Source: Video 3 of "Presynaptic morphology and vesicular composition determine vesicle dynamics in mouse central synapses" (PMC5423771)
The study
The authors label synaptic vesicles in living nerve terminals, film them by confocal microscopy, track them automatically and test what affects their movement. The giant calyceal terminals form in primary cultures of mouse auditory brainstem neurons (cochlear nucleus and MNTB).

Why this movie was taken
It is part of the basic description of vesicle movement in unstimulated giant terminals. The presynaptic neuron expresses cytosolic GFP; the green shape is presumably the terminal rendered from it. Vesicles were loaded with a quantum-dot-tagged antibody (Q655) against the lumenal part of synaptotagmin-2. Each ball is a detected vesicle, coloured by the total length of its track: blue, short (under 2 µm); green, intermediate (2-4 µm); red, long (over 4 µm). It is one panel; a label at lower right names the track class displayed ('Short tracks' in the first frame, 'All tracks' in the last). Imaging was on a single optical section at about 1-1.25 frames per second, near 37 °C, and tracking used 30 s sequences. No clock or scale bar is visible in the two frames checked.

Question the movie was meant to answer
How do labelled vesicles move within a giant terminal at rest, and how do the track-length classes compare?

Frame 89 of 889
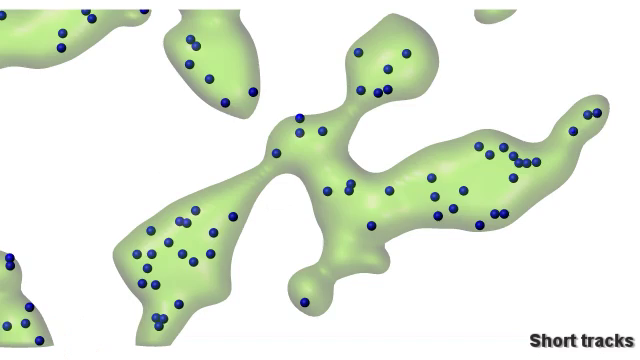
A calyceal terminal is a giant presynaptic ending that, in the auditory brainstem, drives its target neuron with fast, reliable glutamate release. Here the cultured neuron's cytosolic GFP outlines broad swellings joined by narrow necks; the separate pieces may connect outside this optical section. Such terminals hold many thousands of vesicles, which fuse, are retrieved and refill. A vesicle exposes the lumenal part of synaptotagmin-2 when it fuses, so the quantum-dot antibody probably marks vesicles that have recycled, a sparse sample of the pool. Synapsin, actin and crowding are thought to restrain vesicles, while motors on microtubules or actin can carry them further. The experiment asks how much each vesicle travels at rest, without stimulation.

Only vesicles whose whole track stays under 2 µm are displayed now. They occupy nearly every swelling, both deep in the cytoplasm and near the edge, some in pairs or triplets, while the thinnest necks hold almost none. Low-mobility vesicles are therefore distributed through the terminal rather than gathered in one depot. The empty necks may simply reflect their small volume. One frame cannot show whether these vesicles are tethered, jiggling or slowly diffusing, and short tracks could also include vesicles that left focus early.

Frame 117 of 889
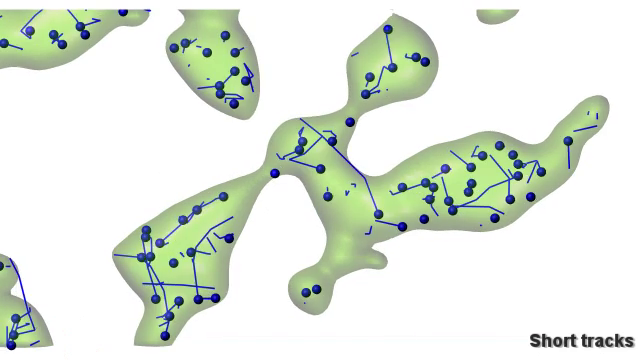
Resting vesicles are not uniformly immobile, even in the short-track class. The trails now building behind them show some that barely leave their starting spot, making only dots or small hooks, while others take sizeable steps across a swelling. One trail runs from the central junction along the curved edge and bends into the adjoining arm, so the passage between these compartments is open to at least some vesicles. Trails point in many directions, with no common flow. This mix fits vesicles alternating between loose confinement and release, by diffusion or brief motor-driven moves. Straight segments cannot decide between these, since each joins positions about a second apart.

Vesicles also vanish, leaving short trails at the narrow tip, while others appear in the isolated swelling and small bulb. Movement through the optical section or lost detection probably explains this better than fusion. Two vesicles now sit at necks that looked nearly empty earlier, so those necks do not exclude vesicles.

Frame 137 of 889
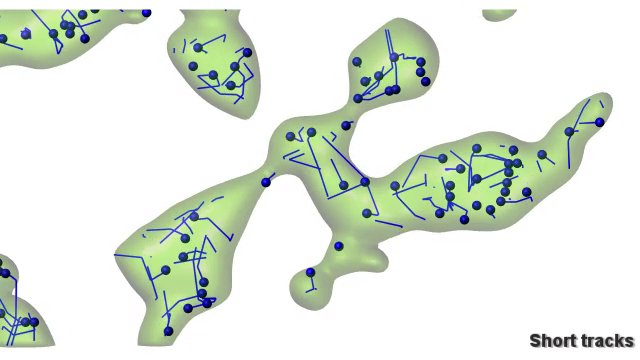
Individual vesicles switch between moving and nearly staying put, so mobility is a changing state as well as a difference between vesicles. The one that earlier travelled along the curved edge into the arm has since barely advanced. In the upper swelling, a trail doubles back almost over itself, which looks more like a reversal than export. Diffusion in a crowded cytoplasm, transient tethering or motors changing direction could each produce this, though mislinked neighbours could mimic a reversal.

The two vesicles at the narrow necks shift only slightly and remain there, so these necks are occupied but not visibly crossed. In the small bulb, one of the pair is lost, while the remaining track steps toward the stalk. A vesicle newly detected in the stalk has no trail, so its origin is unknown. Vesicles also reappear in the distal tip, supporting passage through the focal plane. I see no net flow, consistent with local mixing at rest.

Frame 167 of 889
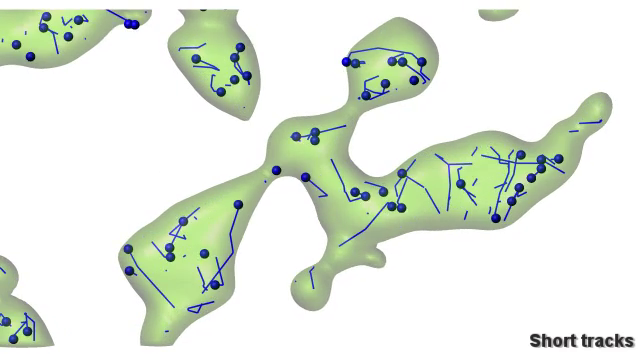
Vesicles in the resting terminal move between neighbouring compartments, then stall. The vesicle first detected in the stalk stepped into the large arm early in this interval and has since hardly moved beside another vesicle. The one that had stayed at the base of the upper swelling likewise appears to have moved into the central junction.

In the upper swelling, a vesicle swept from one edge to the other in several similarly directed steps, then stopped at the membrane outline. Since its whole track is under 2 µm, even "short" movement can span a small swelling. Persistent direction followed by arrest hints at motor transport and capture, but a few random steps ending at a boundary could look the same.

Another vesicle travelled toward the narrow lower neck and halted before it. Directions still differ, so I see no net export. The thinning of detections in the large arm probably reflects ended tracks or focus loss, not pool depletion.

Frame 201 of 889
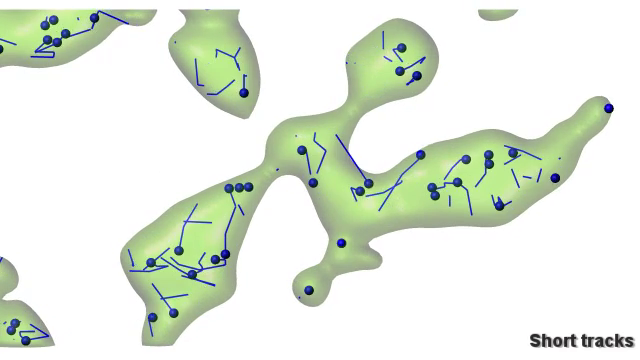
The resting terminal keeps its connecting passages in repeated use. A vesicle near the base of the upper swelling makes one large step along the curved edge into the large arm late in this interval, close to the route an earlier vesicle took. Two passages suggest an accessible corridor, perhaps along a cytoskeletal track, but do not establish one.

Other vesicles again move, then pause. In the large arm, one crosses diagonally to the upper edge and stays there, possibly held by a local scaffold or simply confined. Three vesicles now line up in the tapered entrance to the lower swelling, yet none visibly crosses its neck, so this could be a chance gathering.

The vesicle that stopped at the upper swelling's edge disappears early in the interval, so lasting capture is unproven. Detections fall there and in the isolated swelling while others appear in the stalk and distal tip, more consistent with focal-plane turnover than with release or directed redistribution.

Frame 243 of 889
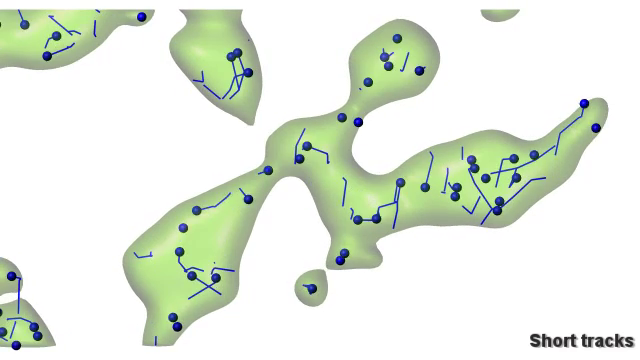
The resting terminal moves individual vesicles through its narrow parts, in both directions. The vesicle in the stalk climbs early into the junction, nearly straight, then pauses and is lost. Meanwhile another advances stepwise out of the large arm along the thin distal process, close to its tip. Repeated steps along a narrow process suggest motor transport on a cytoskeletal track, though narrow walls would also bias diffusion along its length. In the neck above the lower swelling, a vesicle now edges toward the junction without crossing.

At the base of the large arm, near neighbours part ways: one moves across the arm while two shift toward the junction. In the isolated swelling, however, several vesicles move together away from the tip, possibly along shared tracks. Without a common direction elsewhere, bulk flow through the terminal seems unlikely.

The bulb loses its visible link to the stalk but keeps a barely moving vesicle. The thin GFP-filled neck probably left focus or fell below the rendering threshold rather than severed.

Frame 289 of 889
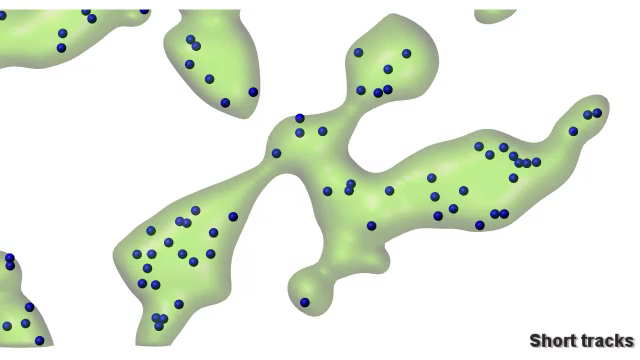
The resting terminal carries vesicles both into and out of its central junction before the recording jumps. The vesicle that had edged up the neck from the lower swelling moves into the junction in small steps, so that passage now appears open too. Another vesicle leaves the junction in long, nearly straight steps, passes the upper neck and reaches the base of the upper swelling, opposite to two vesicles that had shifted inward from there. Such directed runs fit motor transport, but a narrow passage and sparse sampling could straighten diffusion, and it passes very close to a vesicle lingering at the neck, so the two could have been swapped. A vesicle also steps from the stalk into the base of the large arm, then lingers among neighbours.

Then every trail vanishes at once and the vesicles, the GFP outline and the stalk-bulb link return to exactly their arrangement at the start of the display. The sequence has restarted; this is not sudden vesicle recruitment or reconnection, and the fuller population says nothing about replenishment.

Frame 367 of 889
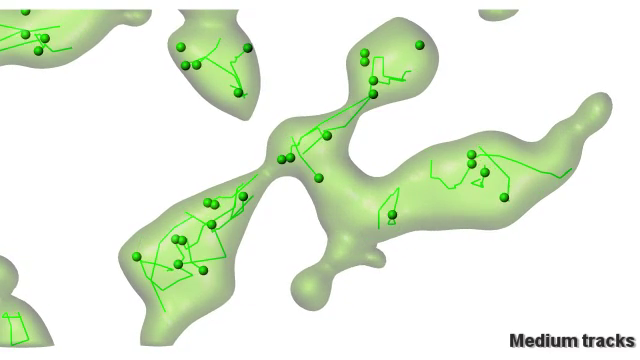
Among vesicles that travel 2-4 µm in total, some cover much of a swelling or pass between compartments, while others wander locally. The sparser population reflects the switch to this class, not vesicle loss.

In the large arm, one vesicle darts outward to the base of the distal process, turns back, then runs inward to the arm's middle and slows, ending opposite in direction to the earlier outward traveller. Another climbs from the arm's base, pauses and turns back. A third traces a tight loop, showing that path length is not net displacement.

A vesicle leaves the upper swelling for the junction in long steps, and at least one other appears to move the opposite way. Below the lower neck, several vesicles appear in succession and mostly step into the swelling along overlapping routes. Shared microtubules or actin could guide them, but the taper itself could channel diffusion, and no vesicle visibly crosses that neck here. This local inward bias therefore does not establish terminal-wide flow.

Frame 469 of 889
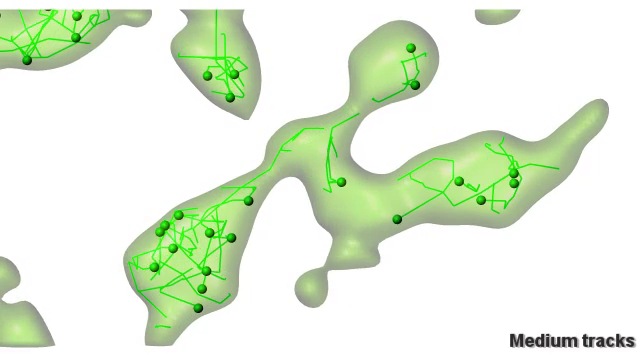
The resting terminal exchanges mid-range vesicles between its central junction and three neighbouring regions. Early on, two leave the junction's lower-neck side on nearly parallel paths: one continues to the large arm's mouth before it is lost, while the other pauses at the junction's base. A vesicle then goes back up across the junction, and soon two descend along almost the same line. This repeated two-way use suggests a shared microtubule or actin track with motor reversals, although geometry, chance or track mislinking could also produce it.

Later, a vesicle leaves the junction and its trail continues through the lower neck into the swelling, the reverse of the earlier short-class passage. Inside the swelling, trails now crisscross, weakening the inward bias I noted and favouring local mixing.

The class swells from about 13 vesicles at its start to about 30, then declines, whereas the short class had dipped from 57 to about 25 and recovered. The bulb's link fails at the same step in both displays, so they probably cover the same seconds. Recruitment is unlikely: tracks cut off at either end of a brief recording fall into a shorter class.

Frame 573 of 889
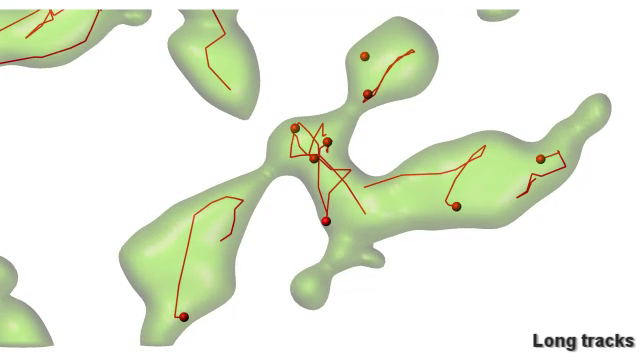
The resting terminal's longest-travelling vesicles run, pause and turn around, so a path over 4 µm need not carry a vesicle far. Only a few are shown because the display has switched class.

In the lower swelling, one vesicle creeps to the neck entrance, turns without crossing, then makes a fast, nearly straight run to the opposite end. Another loops from the base of the junction up and across it, returning close to its start, while a third enters from the arm's mouth and stays in the junction.

In the upper swelling, a vesicle reaches the far edge, then almost retraces its route to the neck; one in the large arm also doubles back before veering off. Such retracing suggests a cytoskeletal track with motor reversals, and the fast run fits transport. Undisplayed neighbours could still cause mislinking and lengthen tracks artificially. Directions remain mixed, arguing for redistribution within the terminal rather than net export.

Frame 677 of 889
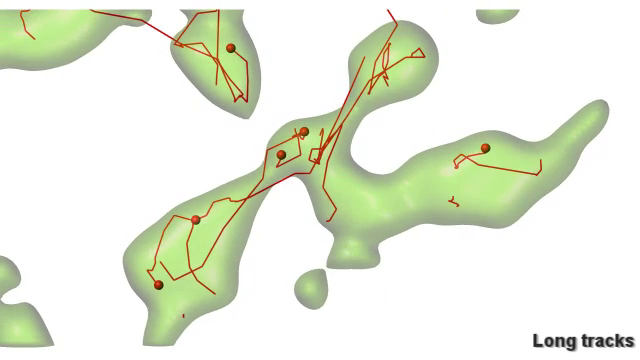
Some long-travelling vesicles link whole compartments of the resting terminal. One runs from the upper swelling down through the junction and the lower neck in long steps, then slows to small steps inside the lower swelling. Fast passage followed by slowing suggests motor transport ending in release or capture, although confinement could also straighten diffusion. At the lower neck's swelling side it meets another vesicle coming the opposite way, and one then crosses up into the junction and loops there. Their tracks could have swapped at that meeting, but traffic crossed both ways.

Another vesicle climbs from the junction to the upper swelling's far edge and lingers. A third rises from the junction's base toward the upper neck, then turns back. These exchanges suggest that separate swellings can share vesicles without stimulation.

One trail also bridges the apparent gap between the isolated swelling and its neighbour, through either a process outside the section or a mislink.

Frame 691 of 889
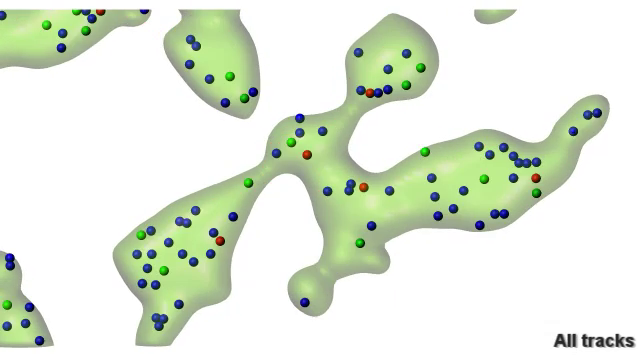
At the start of the sequence, short-class vesicles dominate the resting terminal's detected population, with only a few long travellers scattered among them. The display now combines all classes: 57 short-class vesicles against about 13 intermediate and six long ones. Long travellers sit beside short-track neighbours in the upper swelling, junction, arm and lower swelling, so compartment alone does not set mobility. This dominance belongs to the opening moment, because in the separate displays the short class fell to 25-30 midway while the intermediate class rose to 25-30. A track cut off by the start or end of the recording, or by leaving focus, has less time to grow, so class partly reports how long a vesicle was followed. Attachment to motors, synapsin or other scaffolds may also matter.

Just before the switch, one long-class vesicle shifts to the junction's lower-neck side and another runs away from the isolated swelling's tip, while those in the lower swelling barely advance. The stalk-bulb neck also reappears before the switch, supporting lost focus or thresholding over severing. The fuller population and reset outline mark a sequence restart, not recruitment.

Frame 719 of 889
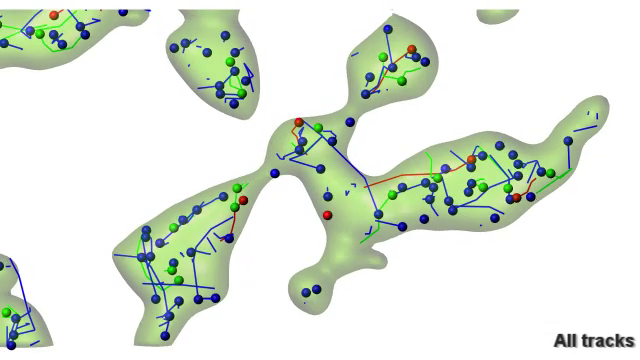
Neighbouring vesicles in the resting terminal now behave independently: some hold still while others run. At the arm's mouth, a long-class vesicle leaves a small cluster at once, takes long, similarly directed steps into the arm, then slows before moving on; its short-class neighbours hardly shift before they are lost. In the upper swelling the order reverses: a long traveller waits among short-track vesicles, then runs to the far edge. Both fit intermittent attachment to motors, or release from a local tether, better than a barrier acting on the whole region, though linking errors in tight clusters remain possible.

Long tracks do not mean constant speed, nor short ones immobility. The long-class vesicle in the junction creeps to its upper edge, whereas a short-class one crosses from the junction into the arm in two large steps. An intermediate vesicle darts to the base of the distal process and turns back, as a short-class vesicle appears there and steps into it. Directions stay mixed, consistent with local exchange.

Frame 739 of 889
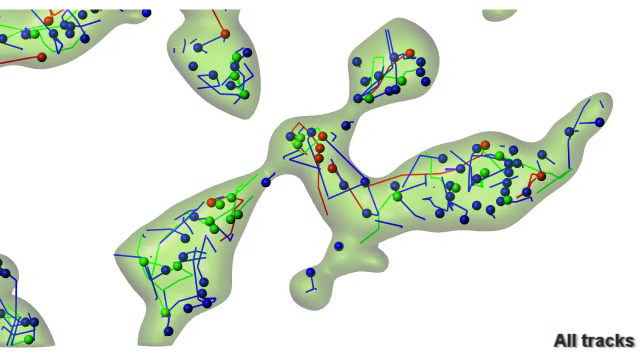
Several long-class vesicles converge within the central junction, yet traffic there still runs both ways. One that began at the junction's base climbs in long, nearly straight steps, then slows beneath others near the top. Another appears at the arm's mouth and moves inward, while a short-class vesicle apparently goes from the junction to that mouth. Opposing paths fit motor transport in both directions on local microtubules or actin, rather than bulk flow, though close encounters here make track swaps possible.

At the lower neck, intermediate vesicles appear and step into the swelling's entrance, joining a growing cluster, while a short-class neighbour barely shifts. The neck therefore passes some vesicles as another lingers; a shared track or the taper could gather them.

In the distal process, a vesicle reaches the tip, then one returns along almost the same line, probably reversing. A long-class vesicle also enters the isolated swelling from outside the field, so exchange extends beyond the connected compartments visible here.

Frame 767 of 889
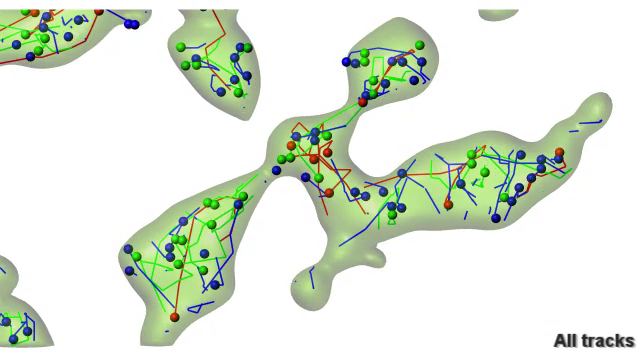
Long-class vesicles in the resting terminal now reverse or run at very different speeds. In the upper swelling, one leaves the far edge and almost retraces its earlier path to the neck. In the large arm, another doubles back briefly, veers toward the opposite edge and slows there. A third, at the lower swelling's entrance, first creeps and then runs almost straight to the far end. Retracing and sudden acceleration fit intermittent attachment to opposing motors on shared tracks better than simple diffusion, though mislinks remain possible.

The upper neck carries traffic both ways: an intermediate vesicle descends into the junction, then one, perhaps the same, climbs back.

These long runs, a short-class sweep across the upper swelling and the stalk-to-arm step repeat the separate class displays, with the vesicles in the same positions step for step. "All tracks" therefore replays the same recording, and I should not count these as independent repeats of those passages.

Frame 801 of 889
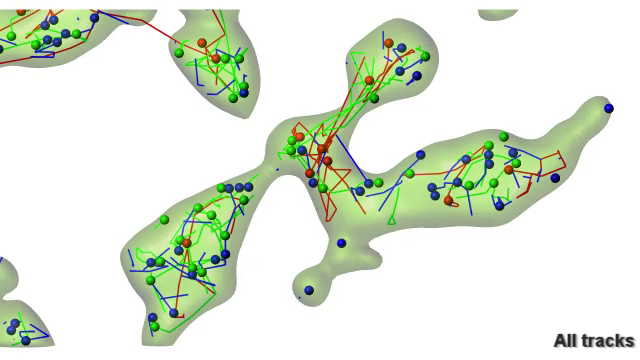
The neck between the upper swelling and the central junction now carries long-class vesicles past each other in opposite directions. One drops from the upper swelling into the junction, while another rises from the junction into the swelling. The vesicle that had retraced its path to the neck turns again and climbs toward the far edge. Repeated use of nearly the same line fits opposing motors on shared microtubules or actin, although the close meeting in the neck could have swapped two tracks.

Elsewhere, movement is more local. A long-class vesicle in the large arm only curls around its stopping place, the one that ran to the lower swelling's far end stalls and is then lost, and another reaches the junction's base and turns back.

The short-class step from junction to arm, the line of three at the lower neck and the track bridging the gap to the isolated swelling also match earlier displays, strengthening the replay interpretation. They add context, not independent evidence.

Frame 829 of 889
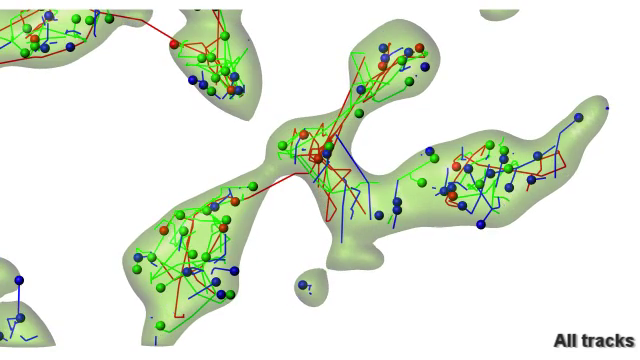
Long-class vesicles mix fast passage with near-arrest. One at the junction's lower-neck side passes through the neck in essentially one long step, then only creeps at the swelling's entrance; its line cuts outside the GFP outline because it joins sparse positions around a bend. In the large arm, another runs from the distal side toward the junction side, then slows. The one climbing the upper swelling reaches the far edge and lingers. Transport followed by motor detachment or capture fits this run-then-stall pattern, though crowding could also slow a diffusing vesicle.

Waiting can also come first: an intermediate vesicle barely moves in the upper neck, then steps into the swelling.

Short-class vesicles again climb from the stalk and enter the distal process, just as the bulb's link disappears. This same sequence in the short-class display further supports replay. With traffic still mixed, nothing indicates terminal-wide flow.

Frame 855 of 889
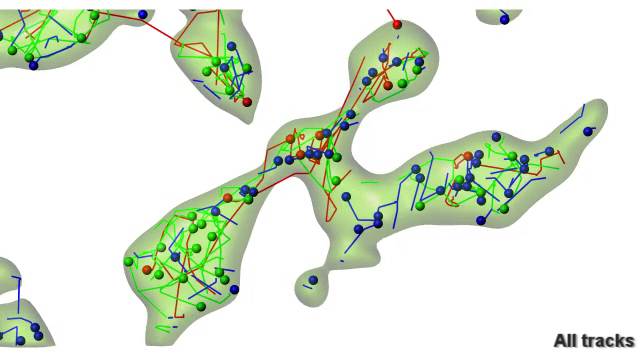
The resting terminal's lower neck now carries vesicles in both directions almost at once. An intermediate vesicle leaves the junction and steps down to the swelling's entrance, while a long-class vesicle climbs the other way, reaching the junction in a few large steps; a short-class vesicle creeps up behind. One passage supporting such different speeds fits intermittent use of opposing motors on shared tracks, though close encounters could have swapped identities.

From the upper neck, two intermediate vesicles descend across the junction along nearly the same line and slow toward the arm. Short-class vesicles collect in the junction, a convergence that could be chance. A long-class vesicle also appears at the upper swelling's outer edge on a trail from outside the field, suggesting an unseen process or a mislink.

The stalk-bulb link comes and goes repeatedly as another vesicle steps from stalk to arm, so severing is very unlikely. Most of these passages match the class displays, again consistent with replay.

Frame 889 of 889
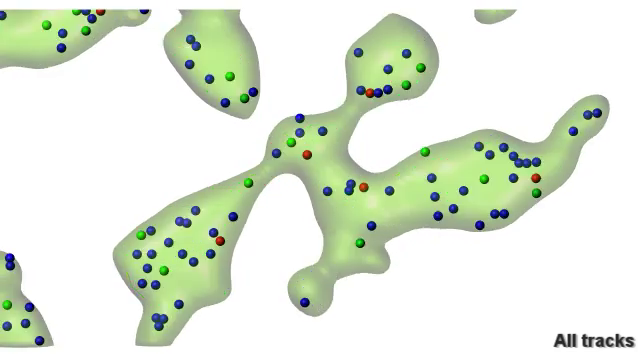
Vesicles in the resting terminal keep crossing the upper neck in small numbers while most shift only locally. A short-class vesicle pauses in the junction, then runs in successive, almost straight steps through that neck into the upper swelling. On the way it meets another that is lingering at the neck's junction side, so the two could have been swapped. A long-class vesicle from the swelling's outer edge crosses toward the neck in large steps and is lost before entering it. Such runs fit intermittent motor transport, though the neck could also channel diffusion.

Arrest follows movement elsewhere: an intermediate vesicle travels to the large arm's base and then barely shifts, and a short-class one steps from the arm's mouth along the curved edge and stops. In the bulb, trails loop within a small space, suggesting confinement. A long-class vesicle meanwhile moves steadily from the lower neck into its swelling.

The trails then clear and the vesicles return to their opening positions, mostly short-class with about six long travellers: the replay has restarted, without recruitment. Overall, the terminal shows local movement plus occasional two-way exchange between swellings, without evident net flow; the mechanism remains inferred.

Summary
A calyceal terminal restocks release sites from a large vesicle pool, and this movie samples the probably recycled vesicles carrying the synaptotagmin-2 antibody. It shows one sequence of about 30 time points, probably 30 s, played four times: short class (frames 89-289), intermediate (to 489), long (to 689) and all together (691-889). Positions in the combined display coincide with the class displays step for step, so it adds no independent evidence.

Short-class vesicles occupied every main compartment. Many shifted only locally, but some crossed a swelling, stepped between stalk and arm or entered the distal process (243). Intermediate ones wandered, looped and passed between the junction and its neighbours (367, 469). Long-class ones ran, paused, retraced their paths and linked whole compartments (573, 677). Traffic ran both ways without evident net flow. Motors, tethers and crowding are plausible causes, but none was tested.

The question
The movie answers this partly. At rest, labelled vesicles mix local, stop-start movement with occasional exchange between swellings. Taking the 2 and 4 µm class limits as a scale, the median step per time point is about 0.14 µm for short, 0.16 µm for intermediate and 0.24 µm for long tracks, whereas median duration is about 3, 13 and 18 points. Short and intermediate vesicles therefore differ mainly in how long they were followed; long ones also step farther. These are estimates from recovered tracks, only eight of them complete long ones.

Separate short tracks are the most numerous, and at the start short-class vesicles outnumber intermediate ones about fourfold (57 to 13). Midway the two are equal (25-30 each), before the short class recovers. Recording ends cut tracks short, which alone can produce this pattern; no vesicle need change behaviour.

The movie cannot show that the classes are distinct populations, or identify a mechanism. Focus loss, localisation error and mislinks all alter track length.

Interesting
1. Vesicles used nearly the same lines through the upper and lower necks in both directions (469, 677, 801). This could reflect shared cytoskeletal tracks with opposing motors. Two-way passage: fairly sure; tracks: unsure, because necks also channel diffusion. In other cultured neurons, actin disruption slowed vesicles within synapses, and microtubule disruption only outside them (PMC3362565). Test: image both alongside faster tracking, then depolymerise each.

2. Individual vesicles ran, stalled or retraced their path (167, 573, 767, 829), and successive large steps tended to keep direction, most strongly in the long class. They may switch between transport and capture. Switching: moderately sure; cause: unsure, because selecting long paths favours straight ones and linking can impose direction: in the companion Video 2, an autoregressive linker draws longer, straighter trails than a Brownian one for the same terminal. Test: link with both algorithms, compare with simulated diffusion in the same shape, and perturb motors or synapsin.

3. The small bulb held only short-class vesicles throughout the sequence, usually one or two, although the nearby stalk exchanged vesicles with the arm. The bulb could be a partly isolated pool. Low confidence: few vesicles, tracks that may end early by leaving focus, and a link that drops in and out of the rendering. Test: image in three dimensions and photoactivate vesicles in bulb and arm to compare their escape.

